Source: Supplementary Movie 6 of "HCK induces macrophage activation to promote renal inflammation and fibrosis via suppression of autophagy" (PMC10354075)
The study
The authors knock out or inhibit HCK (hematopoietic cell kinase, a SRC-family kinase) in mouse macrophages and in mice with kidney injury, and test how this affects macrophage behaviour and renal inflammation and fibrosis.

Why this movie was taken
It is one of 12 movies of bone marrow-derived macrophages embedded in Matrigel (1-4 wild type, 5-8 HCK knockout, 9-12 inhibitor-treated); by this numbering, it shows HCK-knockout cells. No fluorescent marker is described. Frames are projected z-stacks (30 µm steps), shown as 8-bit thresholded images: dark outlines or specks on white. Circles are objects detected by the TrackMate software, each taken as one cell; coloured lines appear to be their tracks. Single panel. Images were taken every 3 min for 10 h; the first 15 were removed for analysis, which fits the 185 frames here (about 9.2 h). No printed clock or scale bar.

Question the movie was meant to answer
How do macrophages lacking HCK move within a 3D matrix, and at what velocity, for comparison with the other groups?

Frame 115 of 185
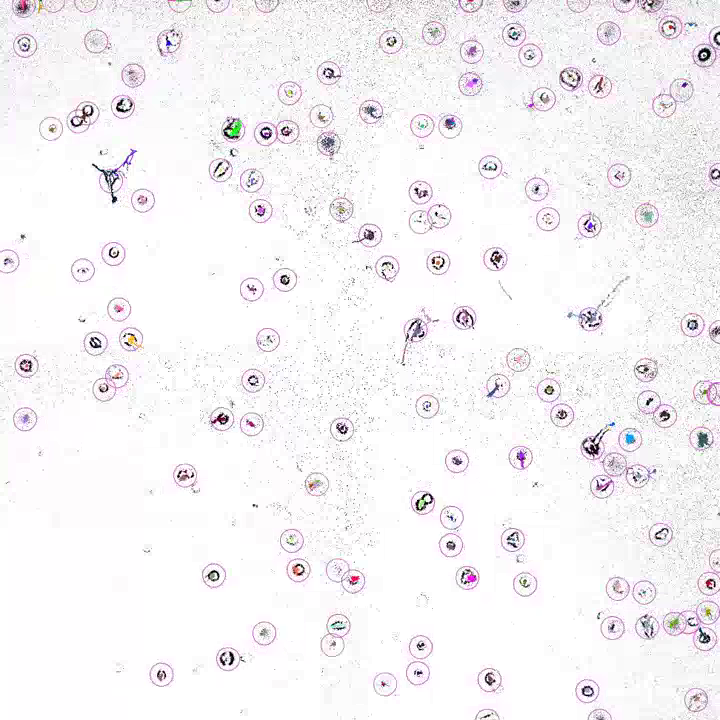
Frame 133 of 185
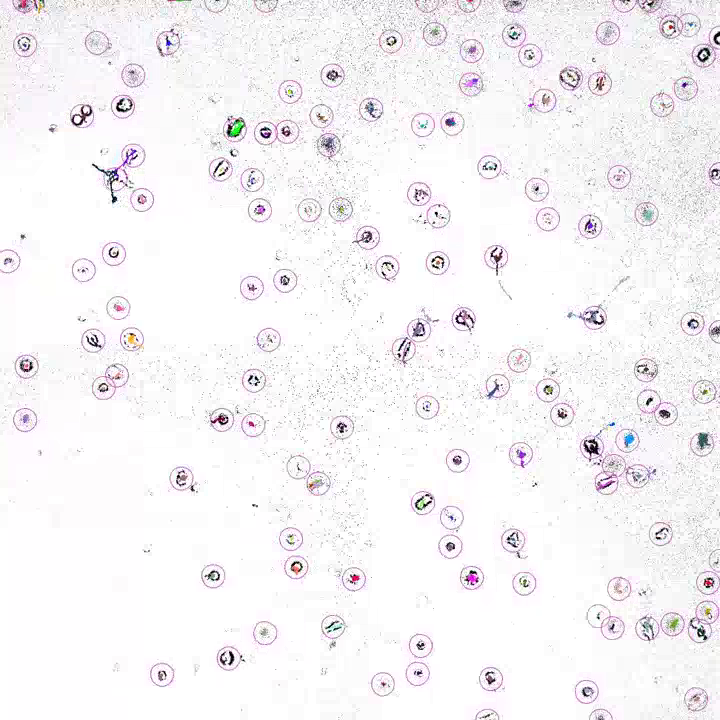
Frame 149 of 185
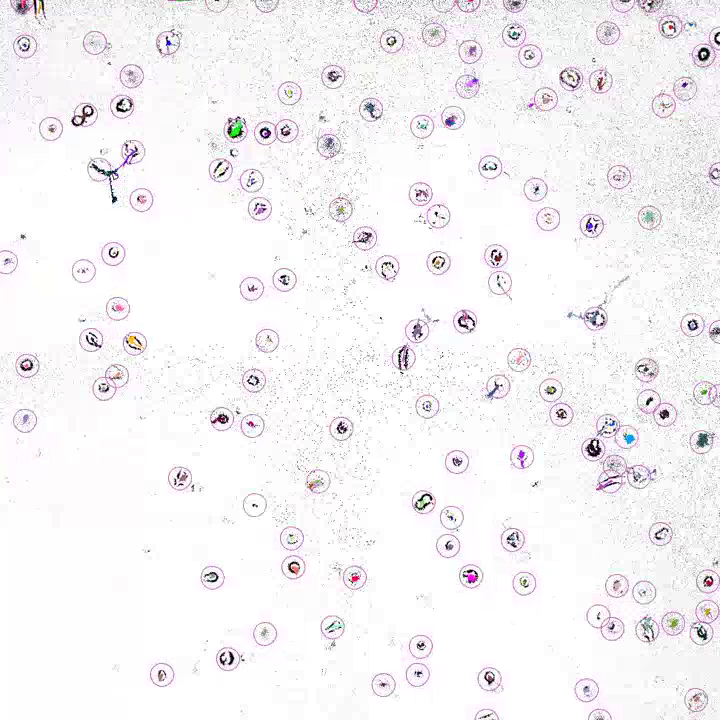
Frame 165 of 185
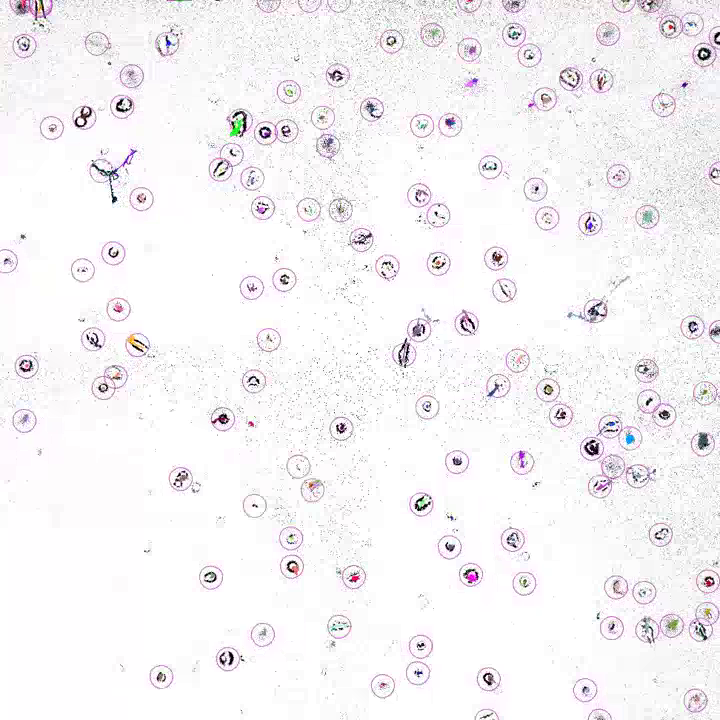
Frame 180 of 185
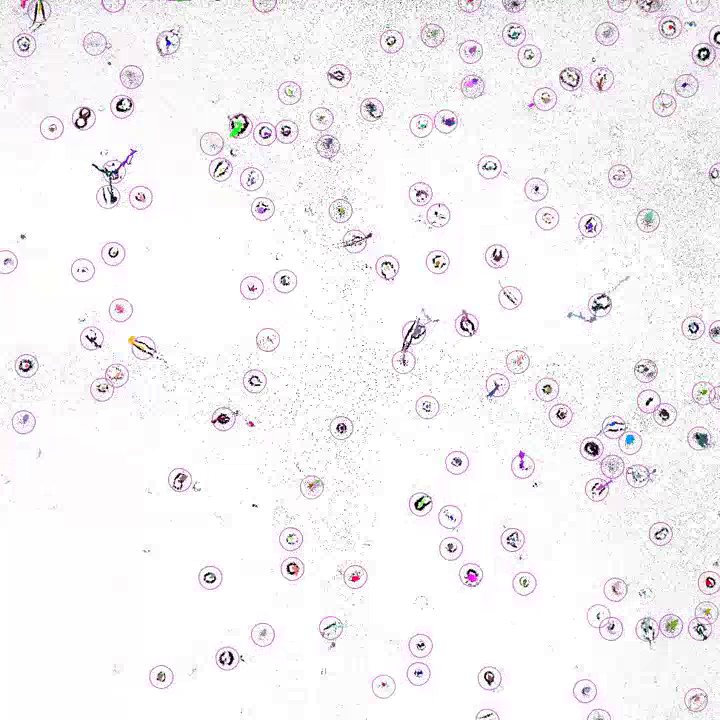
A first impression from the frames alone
Two knockout macrophages share a branched path and probably exchange places. Seen: the two cells go out along different branches by one to three diameters, then return; one comes back about two diameters in roughly 40 minutes and goes on to where the other had rested. The return is among the fastest movements in the movie. Inference: the branches may be durable tunnels or softened planes that make travel cheap, so slow migration in untouched gel may be limited by path-making rather than propulsion. Attraction between neighbours is an alternative. The brief fading of one cell leaves the exchange uncertain.

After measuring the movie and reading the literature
Two gel-embedded macrophages probably swap places once
One pair of macrophages lacking HCK probably swapped resting places in a gel, the second arriving by a side route, and the measurements do not show that they shared an easy tunnel.

The tests that would decide the shared-tunnel idea could not be run: the gel is invisible, depth is projected away, and the second cell was undetected during its first passage. The one direct test available in this pair came out against it. Cell A went out and back along the left branch at nearly equal speeds (1.3 and 1.45 px/frame), a result the first reader named as refuting.

What is seen is a probable exchange of places by one pair of HCK-knockout macrophages. The three-branched figure is an overlay of finished tracks, identical from the first frame. A leaves its resting site around frame 85, reaches the junction where faint B had been seen in frames 1-13, visits the left branch and comes back. B reappears at upper right from frame 121, returns 28 px (1.2 circle diameters) in 39 minutes, and settles by frame 178 where A had rested. B's last leg swings about 15 px to the side of A's stem, so it did not follow A's path there, and its identity across detection gaps rests on the eye. The return is the fastest move in this movie, but three of the four other movies contain faster ones. No exchange was confirmed in those four movies; several automatic hits were not checked by eye.

I also asked whether retraced ground is quicker in general. Closely retraced trips were faster back in 13 of 17, and in 6 of 6 with amplitude of at least 20 px, one wild-type cell and five knockout. In five cells chosen because they reversed, 9 of 9 passes over visited ground beat the first pass. Against this, trips that did not retrace were also faster back in 7 of 11, only 2 of 4 retraced trips in the main movie were faster, one M5 cell made a partly visited pass slower than its first, and step speeds on revisited ground showed no advantage after frame 140, with a paired p of 0.31. Recoil of stretched cells and late gain of motility remain possible.

The paper plots only velocity per group (Fig. 3F); the searched supplements add nothing on reversals. Cells shuttling over their own footprints (PMC8257581) and macrophages making paths in dense matrix (PMC4594015) are known. What remains is a single exchange, best read as chance or crowding, and a weak hint worth testing with labelled gel and cells chosen in advance.

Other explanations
1. Re-used paths are cheaper to travel (the reader's idea): about 20%, cause untested. For: closely retraced trips (gap <=2 px) were faster back in 13 of 17; of those with amplitude >=20 px, 6 of 6 (1 WT cell, 5 KO; ratios 1.8-5.8; the 20 px cut was chosen after seeing the data). In 5 cells (1 WT, 4 KO), 9 of 9 passes over >=90% visited ground beat that cell's first pass (cells picked because they reversed). Against: trips that did NOT retrace (gap >=6 px) were also faster back in 7 of 11, so retracing does not clearly separate them; in the main movie only 2 of 4 retraced trips were faster (0.20, 0.27 against 1.30, 7.74), in M2 0 of 1; of all 11 trips >=20 px, 3 were slower back (0.24, which contains a false join, 0.89, 0.12); M5 (414,95) made a 64%-visited pass at 2.43, below its first 2.98 px/frame; step speeds on new versus revisited ground 1.42 versus 1.84 px/frame, no advantage after f140 (2.02 versus 1.94), paired 5 of 6 cells, p=0.31.
2. Slow extension then recoil of a stretched cell: plausible for first returns; M5 (414,95), fast in both directions, speaks against it as the only cause. Not separable here.
3. Cells speed up with time: field-wide mean rose only 0.176 to 0.197 px/frame, but individual cells leave a round resting state slowly; not excluded.
4. Attraction or displacement between A and B: about 15%, untestable with one pair.
5. Identity swap near f137-145: about 10%; centres stay about 23-36 px apart with small steps.
6. Different depths in the projected stack (30 µm steps): not excluded.

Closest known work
PMC8257581 (opened at passages; nearest): single cells shuttle within ground they have visited, guided by long-lived footprints, with roughly constant speed inside it. Same: back-and-forth motion over own path. Differs: passages read do not concern macrophages in Matrigel or two cells exchanging places.
PMC4594015 (opened at passages; review): in low-porosity matrix, macrophages create paths by proteolysis, ingestion and compaction. Same: path-making macrophages. Differs: no first-versus-repeat passage speeds in the passages read.
PMC10980809 and PMC3578809 (openings only): microtracks as migration routes; monocyte/macrophage matrix tunnelling in Matrigel. PMID 19897576 not opened.
Left as new: only one observed exchange, and an unconfirmed hint about speed on retraced paths.

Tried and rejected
Three-branched lines as tunnels: rejected, static overlay. Published coloured tracks for B: incomplete, own detector used. Top displacement at f114 in a check: false link. Ratio 3.25 for A and A's 0.46 to 1.52: rejected, they compare different branches. Pooled return/out ratio 2.1 over 30 trips, 21 faster (p=0.02): not used as support for path re-use because it mixes 17 retraced, 11 non-retraced and 2 intermediate trips.

